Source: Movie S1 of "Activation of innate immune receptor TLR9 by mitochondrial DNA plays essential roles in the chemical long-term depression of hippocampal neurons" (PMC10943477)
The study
The authors use cultured hippocampal neurons from embryonic day 17 ICR mice. They apply NMDA, which activates NMDA-type glutamate receptors, as a chemical model of long-term depression (a lasting weakening of synapses), and ask whether mitochondria and the innate immune receptor TLR9 have a role in it.

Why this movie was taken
It is part of the live imaging of mitochondria and dendrites around NMDA application. The neuron expresses CFP with a mitochondria-targeting signal (mito-CFP, marking mitochondria; apparently the cyan to white signal) and mCherry (red, showing dendrite shape). It is a single merged view of dendrites, filmed on a confocal microscope in a stage-top incubator. NMDA was used at 50 µM; this appears to be the condition without the TLR9 antagonist ODN2088. The methods give one image per minute before and after NMDA, with neurons followed for up to 7 min after it. No clock, scale bar or mark of NMDA addition is seen in the two frames supplied, so the frame at which NMDA was added is not known.

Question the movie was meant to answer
Does the shape of mitochondria or of the dendrites change after NMDA is applied, and if so, when and how?

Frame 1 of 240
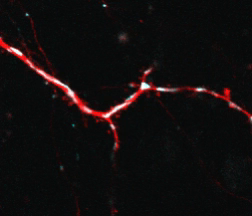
This hippocampal neuron carries a branched dendrite whose shaft and short, spine-like protrusions are filled by mCherry, while mito-CFP marks the mitochondria inside. Excitatory synapses sit mostly on such spines; their NMDA receptors admit calcium when glutamate binds and depolarization relieves the magnesium block. Dendritic mitochondria supply ATP for ion pumping and take up part of that calcium, and their length reflects a balance of fusion and fission. Bath NMDA opens receptors across the cell at once, so the experiment asks whether this calcium and sodium load reshapes the mitochondria, the dendrite, or both.

For now the dendrite looks healthy and unstressed: its shaft tapers smoothly, without the beaded swellings typical of excitotoxic overload, and it still carries many small protrusions. The mitochondria are mostly long and tubular, running almost end to end along the thick parent dendrite, apart from a bare stretch just before the fork, and as separate rods with gaps in the thinner daughters, although end-to-end neighbours could blur into one at this resolution. A compact mass fills one branch point, probably several mitochondria clustered there. The fine neighbouring processes, probably axons, hold only small isolated mitochondria. This fits a resting state before NMDA, though the frame carries no mark of when NMDA is added.

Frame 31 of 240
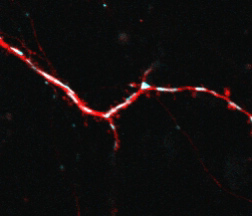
The neuron is still holding its resting architecture: mitochondria stay elongated, and the dendrite keeps its smooth calibre and spine-like protrusions, with no beading. The picture is unchanged through at least frame 21 and differs by frame 31, so each exposure is probably repeated over many frames and this interval may span only one recorded step, about a minute.

In the parent dendrite, the mito-CFP signal now resolves into distinct rods, two of them overlapping side by side at the bend, with a thin, faint stretch nearer the dendrite's origin. This sharpens the earlier note: the near-continuous run was at least partly neighbours blurred together. Fission could also separate them, but neighbouring axons fade while another becomes clearer, so a small focus shift is likelier. The branch-point cluster and the rods in the daughter dendrites keep their places, consistent with the mostly anchored dendritic mitochondria known from other mature neurons. Nothing here yet indicates an NMDA response.

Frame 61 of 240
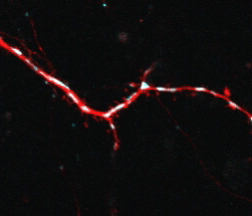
The mitochondria are beginning to change shape while the dendrite largely keeps its own. In the parent dendrite, the two rods that overlapped at the bend now lie end to end with an mCherry-filled gap between them, and the next rod toward the fork has drawn into a short, thick body. Just beyond the fork, the run of mitochondria that reached almost to the next branch point has also parted: the thick rod at the fork has shortened, leaving a clear gap before the thin tubule beyond it. The rod nearest the dendrite's origin is shorter and plumper too, and the pair in the distal daughter is slightly more divided.

Shortening with thickening, and without obvious scattering of small fragments, suggests that each mitochondrion is drawing up in place, perhaps as calcium and osmotic load act on its matrix. Drp1-driven fission could add to the separation, but no single tubule can be followed as it splits. Several rods change together while the out-of-plane fine processes look much as before, so this may be an early NMDA response rather than another refocus, although the addition is unmarked. The shaft is no wider and remains unbeaded, and most spines persist, so any dendritic swelling has yet to appear.

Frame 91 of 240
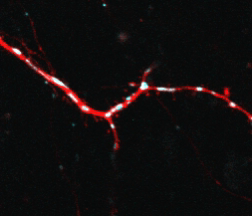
More mitochondria are now rounding and constricting, in several branches at once, which makes an NMDA response more likely than refocusing. The clearest case lies just beyond the fork, where one nearly continuous rod has become a string of a compact body at the fork, a small link and a plump oval. Further along, a thin tubule has condensed into small beads, and the branch-point cluster is losing its angular outline. In the distal daughter the two outer rods have shortened to ovals or near-spheres, but the pair next to the branch point is still elongated. In the parent dendrite the bend rod, the long rod before it and the most proximal one also remain rods, so the response is not yet general.

Each body stays where its parent rod was, so the change is local remodelling, not transport. Calcium entering through NMDA receptors probably drives it, by swelling the matrix and perhaps activating Drp1 through calcineurin; constrictions and blurred gaps cannot prove complete fission. The shaft may be starting to thicken, and fewer spines stand out, but the dendrite remains unbeaded.

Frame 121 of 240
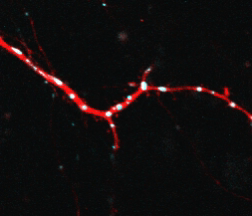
Most dendritic mitochondria have now collapsed from rods into near-spheres, and much of this is rounding rather than splitting. At the bend of the parent dendrite, one rod has drawn in from both ends to a single round body at its middle, leaving mCherry-filled cytoplasm on either side and no visible fragments; its neighbour toward the fork has rounded too. The long rod before the bend has pulled its distal end back and is about half its former length. Beyond the fork, the string has resolved into round bodies with small ones between them and a clear gap after the fork, so division may contribute there. In the distal daughter, the pair next to the branch point has become one oval occupying only its proximal half. Nearby structures keep their sharpness, so the distal half was probably drawn in or merged rather than lost from focus.

Matrix swelling from calcium and ion influx, perhaps with loss of cytoskeletal tethering, could explain this, although rounding alone does not show that volume has increased. The most proximal body is still a rod and the thin mitochondria beyond it are only beading, so the response is uneven. The shaft is now slightly wider, by roughly a tenth, and fewer spines stand out than at the start, so the dendrite is changing mildly as well, without beading.

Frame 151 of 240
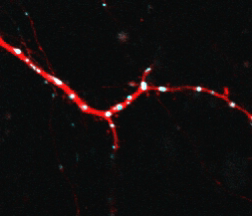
The late-responding mitochondria near the dendrite's origin are now catching up, while those that had already rounded hold their shape. The most proximal long body has shortened into a teardrop, drawing in toward its distal end. The thin beaded stretch beyond it has condensed into one separate bead and a close chain of about three, with mCherry-filled cytoplasm opening between the chain and the next plump mitochondrion, which still keeps a faint tapered tail. Here division looks more plausible than at the bend, but the beads may still be joined by bridges too thin to resolve.

From the bend outward, the bodies barely change, so rounding there seems near its endpoint. The proximal lag could reflect slower ion loading in a thicker shaft with less membrane per volume, or differences among the mitochondria themselves. The shaft remains smooth and unbeaded, so extensive mitochondrial remodelling still has no matching collapse of dendritic shape.

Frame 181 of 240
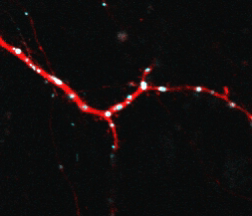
The mitochondria are now mostly holding their rounded state, with slow remodelling confined to the few that were still tapered. The most proximal body, a teardrop before, is now a round body with a small bead at the former tail; the mito-CFP signal barely dips between them, so they are probably still joined. That looks more like pearling, a tube pinching into beads under altered membrane tension or matrix swelling, than completed Drp1-driven fission, though matrix signal cannot prove that the membranes are continuous. The nearby chain reads slightly more clearly as separate beads, and the mitochondrion in the short upper daughter has contracted from a short rod to an oval.

The plump body before the bend keeps its tail, so the response remains uneven. The spheres at the bend look dimmer, but neighbouring fine processes changed visibility too, so focus is likelier than loss of mito-CFP. No rod has re-elongated, so there is no sign of recovery. The dendrite stays unbeaded and keeps its slightly fuller calibre, with about as many visible spines as in the previous exposure.

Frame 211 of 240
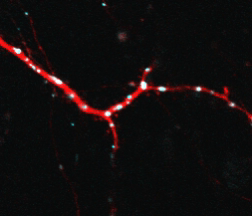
The mitochondria show almost no change over this step: nearly every rounded body keeps its size and place, and none has lengthened back into a rod. The remodelling seems to have slowed to a plateau, although that rests on only the last few exposures. The rounded state may persist because NMDA is still loading the dendrite with ions, or because rebuilding tubules by fusion and re-tethering takes longer than has been recorded.

The most proximal mitochondrion's small bead now reads as a short taper on the main body, which supports the view that the two never divided. The beads of the nearby chain remain distinct, and the plump body before the bend keeps its tail. The dendritic shaft still shows no beading; it holds its slightly wider calibre, and fewer spines are visible than at the start. The first exposure shows several out-of-plane processes with similar sharpness, so focus alone is unlikely to explain the wider shaft, though individual spines may have tilted out of the plane. The mitochondria thus stay rounded while the dendrite is only mildly altered.

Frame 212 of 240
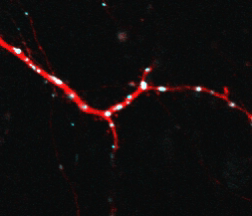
The neuron shows no change over this interval: each rounded mitochondrion, the proximal chain of beads, the tailed body before the bend and the dendritic spines all match the previous frame, as do the isolated mitochondria in the fine neighbouring processes. Even the faintest mito-CFP signals are the same, so this is one recorded exposure shown again, with no new biological time elapsed.

The match therefore cannot count as further evidence that the mitochondria have stabilised; the plateau still rests on comparing the last few distinct exposures. The mitochondria remain rounded in an unbeaded dendrite, and whether they would recover, or the dendrite would later deform, is still open.

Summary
Dendritic mitochondria supply ATP and buffer calcium, while NMDA receptors let calcium and sodium into the dendrite. The movie holds eight distinct exposures, each repeated for 30 frames. In the first two (frames 1–60) the neuron kept mostly elongated mitochondria in a smooth, spiny dendrite. At frame 61 some rods were shortening and gaps opened at the bend and beyond the fork. At frame 91 several branches held rounded or constricted mitochondria, and by frame 121 most rods had become near-spheres in place, while thin proximal tubules were only beading. Those condensed into a chain and the most proximal body rounded through frames 151–181. From frame 181 to 211 little changed, and no rod re-elongated. The average length-to-width ratio of the mito-CFP bodies fell from about 3.5 at frame 61 to 2.6 at 91, 1.7 at 121 and about 1.5 at the end.

Ion loading probably explains this, with matrix swelling as one possibility, but rounding in projection does not show that volume rose. Much of it was whole-rod rounding; division is plausible only in the chains. Drp1 is uncertain: in other cultured neurons, Drp1 knockdown did not prevent NMDA-induced mitochondrial fragmentation (PMC5776080). At one image per minute most of the change took about three minutes and the whole movie about seven, but no clock confirms it.

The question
The movie answers this partly. Mitochondrial shape clearly changes: elongated at frames 1–60, shortening at 61, mostly round by 121, still round at the end. Dendritic shape changes mildly: from about frame 121 the shaft is roughly a tenth wider, and from frame 91 about a quarter to a half fewer spines are resolved, with no beading or branch retraction. Several out-of-plane structures look about as sharp in the last exposures as in the first, so focus alone is unlikely to explain the wider shaft, though it may hide some spines. The first mitochondrial changes precede the dendritic ones by about one exposure; most of the rounding then accompanies them. Attribution to NMDA is likely but unproven, because its addition is unmarked and no vehicle control is shown; the delay after NMDA cannot be measured. "How" is seen as shape only: rounding in place, with possible splitting. The movie does not test TLR9 or synaptic weakening.

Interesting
1. Thin proximal mitochondria became a chain of beads (frames 61–181), whereas most thicker rods rounded whole; the rod just beyond the fork was an exception that became a string. Starting diameter may help decide between pearling and rounding. Moderately sure of the pattern, unsure of the cause. Beads in a matrix signal do not prove fission, swelling or continuity (PMC13627768). Test with super-resolution imaging, matrix photoactivation to check continuity, and Drp1 knockdown.

2. Rods collapsed in different ways: the bend rod shrank to its midpoint (91–121), the pair in the distal daughter ended as one oval in its proximal half in a single step (91–121), and the long rod before the bend lost its distal end. Anchors at one end of some rods could explain this. NMDA also fragments the dendritic ER within minutes in hippocampal neurons (PMC2668765), so ER contacts may be lost unevenly. Low to moderate confidence, since rods lying side by side confuse tracking. Test by labelling ER contacts and actin, then disrupting tethers.

3. Proximal mitochondria rounded later, and one before the bend still had a tail at the end. Local calcium load, shaft thickness or mitochondrial energy state could differ. Fairly sure of the lag here, but this is one dendrite. Test with simultaneous cytosolic and matrix calcium and membrane-potential imaging across many dendrites.

